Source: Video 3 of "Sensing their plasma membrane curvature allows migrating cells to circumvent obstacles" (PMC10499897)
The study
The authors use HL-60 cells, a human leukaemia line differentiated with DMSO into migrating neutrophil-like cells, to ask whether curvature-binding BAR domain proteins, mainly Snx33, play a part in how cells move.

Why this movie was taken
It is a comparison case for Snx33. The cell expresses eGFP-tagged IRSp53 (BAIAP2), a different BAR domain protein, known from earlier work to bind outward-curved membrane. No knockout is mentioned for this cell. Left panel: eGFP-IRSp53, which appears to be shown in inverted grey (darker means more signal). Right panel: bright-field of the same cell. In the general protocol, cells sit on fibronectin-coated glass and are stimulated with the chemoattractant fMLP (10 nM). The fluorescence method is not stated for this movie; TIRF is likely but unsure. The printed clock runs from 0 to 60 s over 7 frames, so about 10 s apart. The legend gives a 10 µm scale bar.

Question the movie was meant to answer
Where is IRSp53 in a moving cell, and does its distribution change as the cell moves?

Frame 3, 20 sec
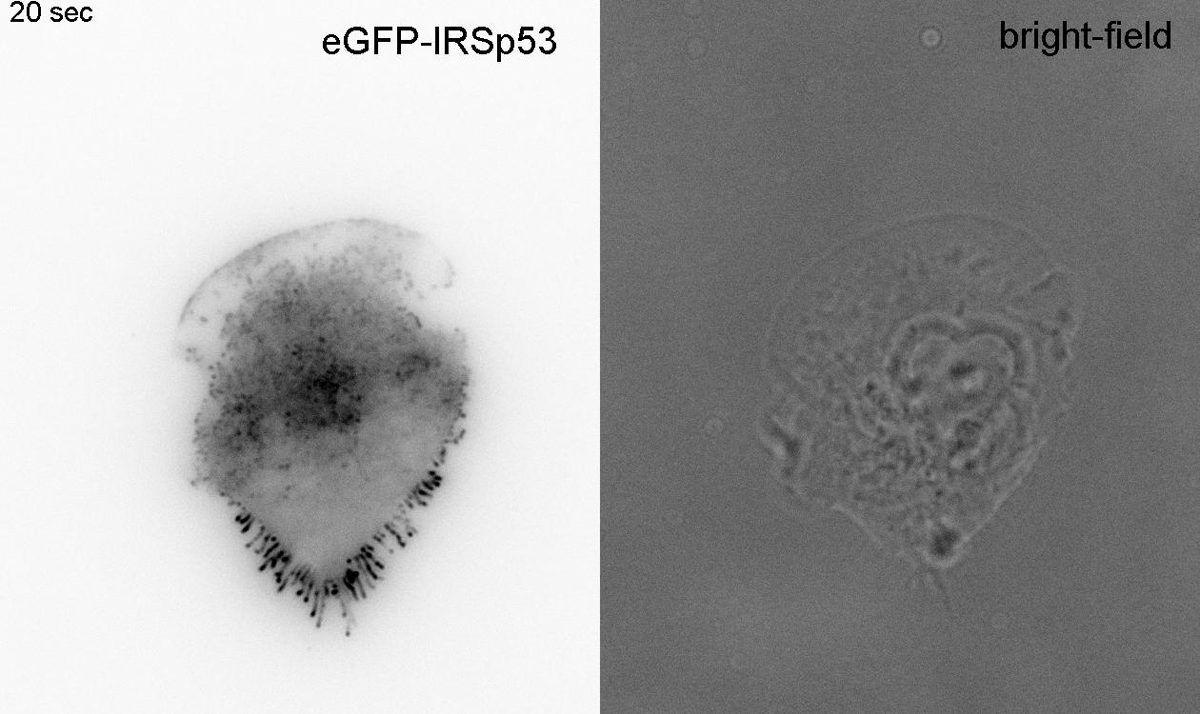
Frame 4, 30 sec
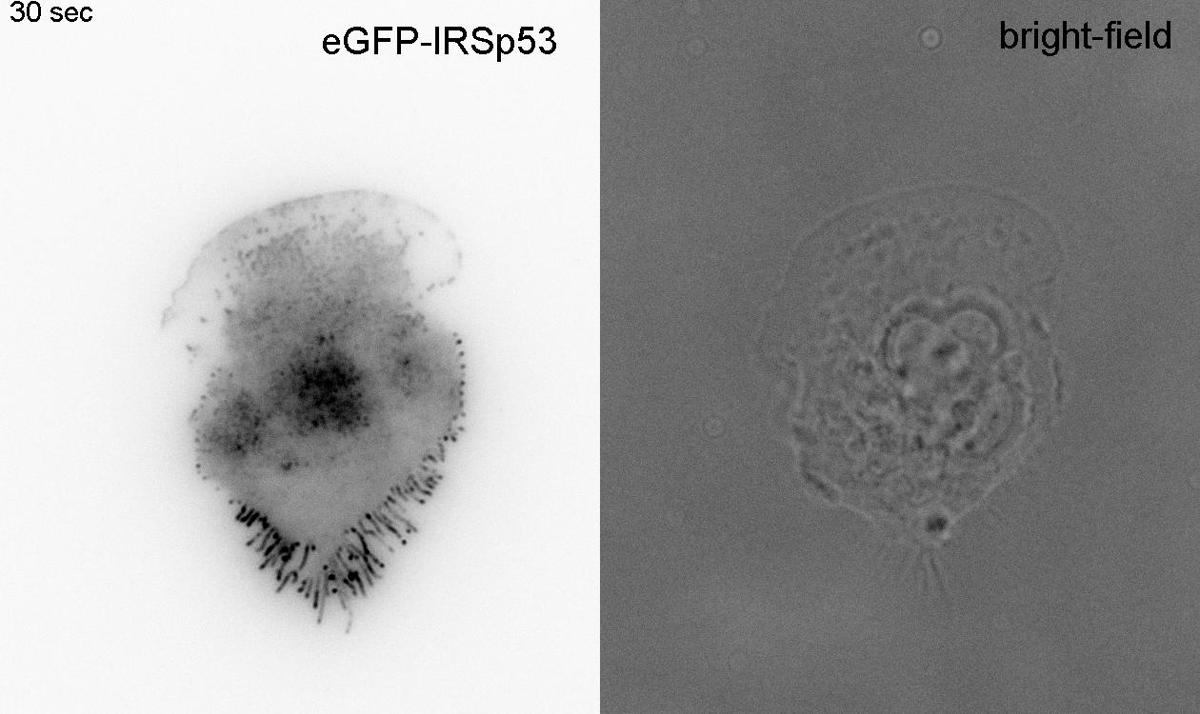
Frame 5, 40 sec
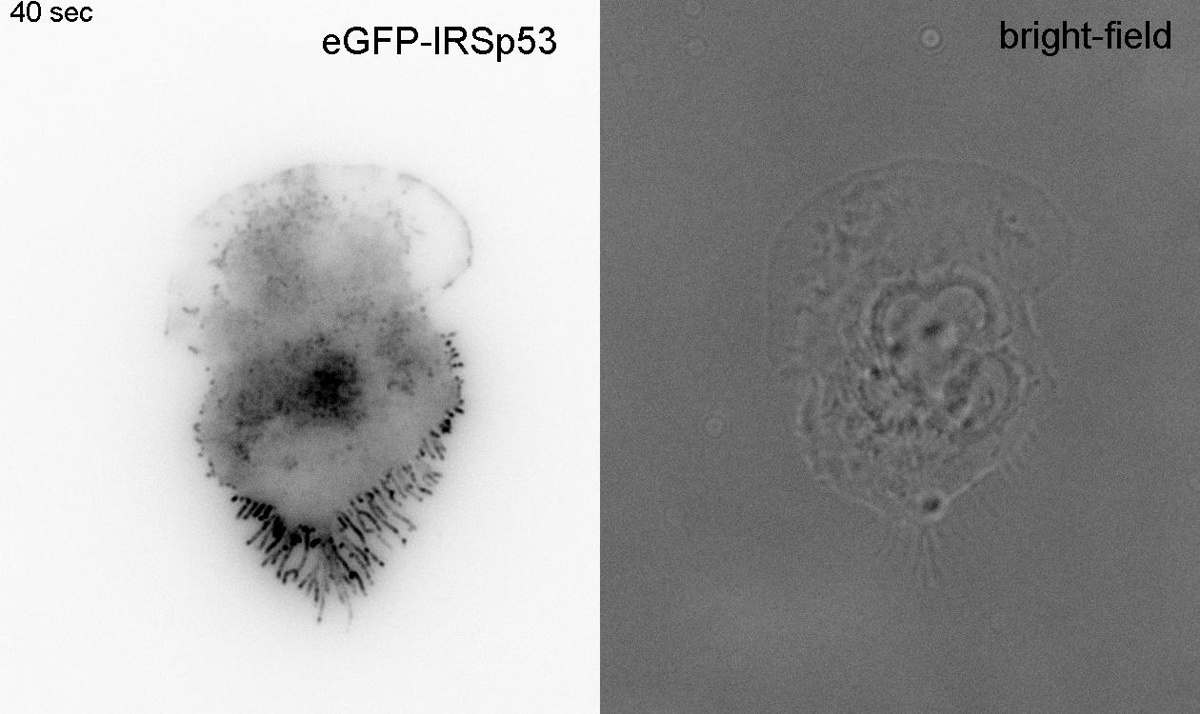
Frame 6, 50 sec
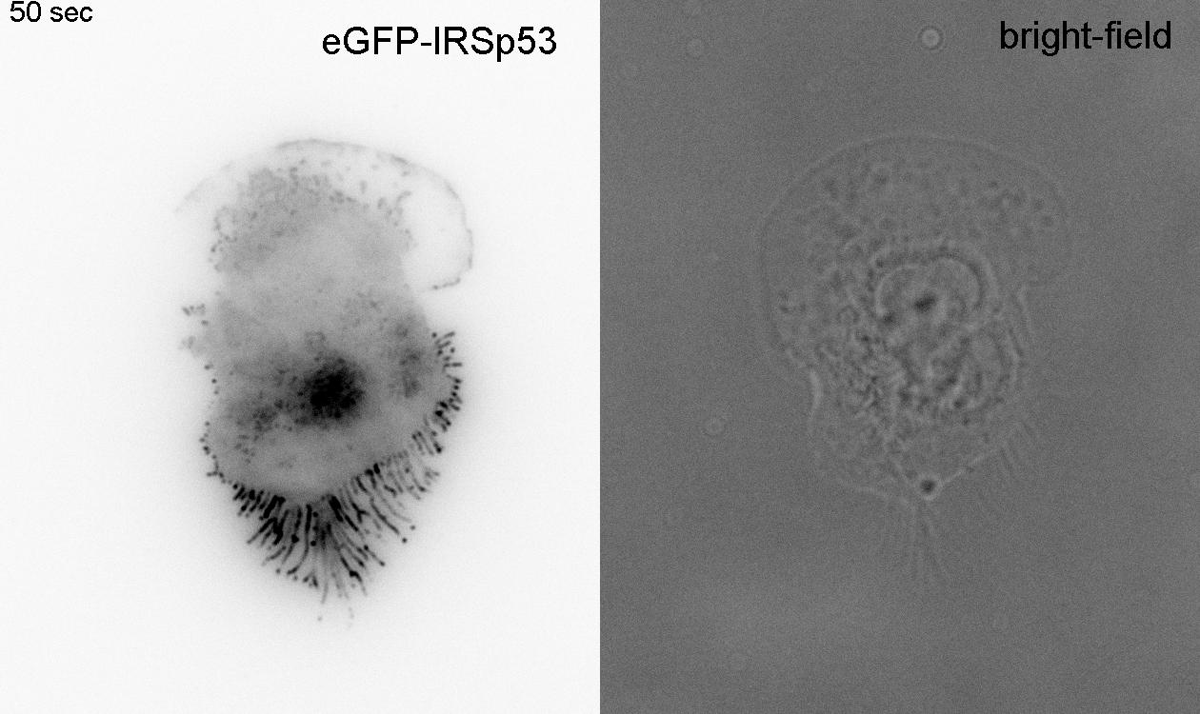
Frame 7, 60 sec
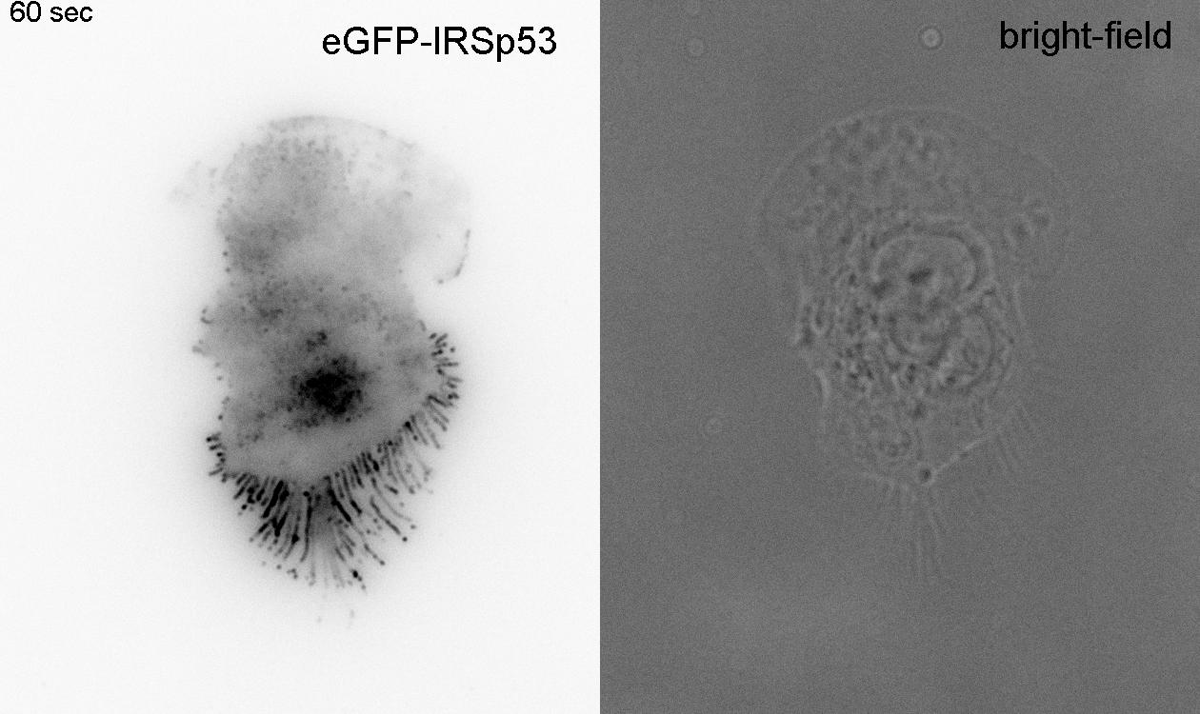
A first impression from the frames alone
Three IRSp53 pools form a transverse row that stays nearly fixed to the glass while the nucleus passes over it. Frames: the notes describe the core as fixed, but the two flank patches also hold nearly constant positions on the glass (the one on the fibre-rich flank from about 0-20 s to 50 s, the other from about 20 s with slight inward drift). The three lie in one oblique line across the cell. In bright-field the nucleus starts over or slightly behind this line and ends clearly ahead of it. The side patches fade by 60 s while the core becomes more compact. Inference: this may be one substrate-coupled belt of ventral membrane (adhesions, folds or endocytic sites) that the cell rolls past and that consolidates in its centre, not three random fluctuations. Staying put as the nucleus moves argues against nuclear pressure on the glass as the cause.

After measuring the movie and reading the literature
IRSp53 patch stays on glass as nucleus passes
In the one crawling white-blood-cell-like cell filmed, a dense patch of the membrane protein IRSp53 on the underside stays at one spot on the glass while the nucleus moves forward over it, but so does nearly all the fine texture under the cell, so the "row of three" is one lasting patch with two short-lived side patches rather than a proven belt.

A crawling neutrophil-like cell must hold the glass with its underside while its nucleus and granules travel forward. What could not be tested comes first: there is one IRSp53 cell, no membrane or adhesion marker in it, and the source's Supplementary Fig. 6 was not available.

In this cell the division of labour is clear. A dense patch of eGFP-IRSp53 keeps its position within about 11 px from 20 to 60 s, while the nucleus moves about 93 px. The same matching test applied to the same windows finds forward motion in 27 of 30 bright-field windows but fixity in 29 of 30 fluorescence windows. The first reader's core observation is right, with one limit: the nucleus centre passes the patch, but its rear lobe is only just ahead at 60 s.

The "row of three" is weaker. Side patches exist, rising to 1.3-1.4 times their surroundings, the left mainly at 20-40 s and the right at 10-50 s, and both are gone at 60 s. The right one is fixed in frames 2-5; the left drifts inward or reshapes. The core climbs from 1.25 to 1.68 times its surroundings, with clipping.

If the pools were a special anchored belt, texture outside them should slide. It does not: core texture correlates in place at 0.38 after 10 s and 0.22 after 40 s, and the dim region behind the row at 0.44 and 0.31. Overall 79 of 100 grid windows are stationary; the 21 exceptions include some over the core, and strict zero-shift core correlation is poor at 30-40 s. Membrane-only cells are partly fixed too, 38/65, 48/94 and 23/55 windows, but 0 of 4 other-marker movies shows a compact core. Fixity is therefore a general feature of the underside here; what is particular is where IRSp53 signal is dense and how long it lasts.

Nuclear pressure alone fits poorly, since the patch does not follow the nucleus, but could have started it. Folds, extra membrane or closer contact remain a real rival: DiI shows a bright flank patch that moves first and then stays. Recruitment of IRSp53 is unproved.

The source text and legends describe IRSp53 only at the front and retraction fibres, and Figs 1-4 do not show it. The nearest paper opened reports glass-fixed, integrin-dependent WASP puncta in HL-60, limited to the front half. The remaining novelty is a compact IRSp53 patch persisting to the rear in one cell. Co-imaging with CAAX and integrin, with and without EDTA, would decide it.

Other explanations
1. Folds, extra membrane or closer contact rather than recruitment (about 50%; compatible with the explanation above, as it asks what makes the pools bright). For: DiI p-TIRF has a bright flank patch, 1.9-2.7 times body median, whose peak moved from (y106, x167) to (79,289) in frames 1-9 and then stayed within about 10 px to frame 21. Against: CAAX cells reach only 1.2-1.4 times body median, their peaks wander, and none has a compact core, versus 1.5-1.9 here. Different cells and markers, so weak.
2. Nuclear pressure as sole cause (about 12%). For: the core lies under or between nuclear lobes in most of frames 1-6 and is only just behind the lower lobe at 60 s, so a pressure-free period is barely sampled. Against: the core does not follow the nucleus, and its contrast peaks at 50 s with the nucleus centre about 60 px ahead.
3. Organelle seen through a thick optical section (under 3%). Against: 27 of 30 bright-field windows move, 29 of 30 fluorescence windows do not.
4. Uneven illumination (under 3%). Against: sharp, changing edges and own puncta.
5. Podosome-like or actin cluster, or clathrin sites (about 15% each; could be what the patch is). No marker. IRSp53 is linked to podosomes in NIH-Src cells; clathrin in HL-60 is rear-biased, matching only the late core position.

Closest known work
Nearest: PMC8719638 (opened, passages read). Endogenous WASP in HL-60 forms ventral puncta "remarkably stationary" relative to the coverslip on the minute scale despite cell displacement; blocking integrin adhesion makes them flow rearward. Same: cell line, glass-fixed texture under a moving cell. Differs: WASP, inward/saddle curvature, front half. Left as new: a compact IRSp53-dense area, seen in one cell, that persists behind the nucleus centre.
PMC8185649 (opened, passages read): WAVE complex recruits IRSp53 to saddle curvature and lamellipodia; no fixed central ventral pool in those passages.
PMC3608619 (opened, passages read): IRSp53 at podosomes in NIH-Src cells; different cell type.
Not opened, search openings only: PMC3206032, integrins engage matrix behind ventral actin waves; PMC12307229 and PMC12889812, central actin in compressed leukocytes; PMC9982589, IRSp53 couples protrusive tips to nucleus on fibres.

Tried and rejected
Special belt: not supported, since texture outside the row is equally stationary. Fixed illumination and bleaching: rejected. Flank centroids in fixed boxes discarded as box-dependent and pulled by the core; free peak tracking was also pulled to the box edge at x 284, so only separate flank peaks were used. Nuclear template in frame 1 failed (r 0.18-0.24). The earlier worry that the window test might be blind to motion was tested: it finds moving bright-field windows 27 of 30 and a synthetic shift 6 of 6, though the synthetic case had little noise. Core "consolidation" by area was not relied on because of threshold merging and clipping. Supplementary Information could not be opened.

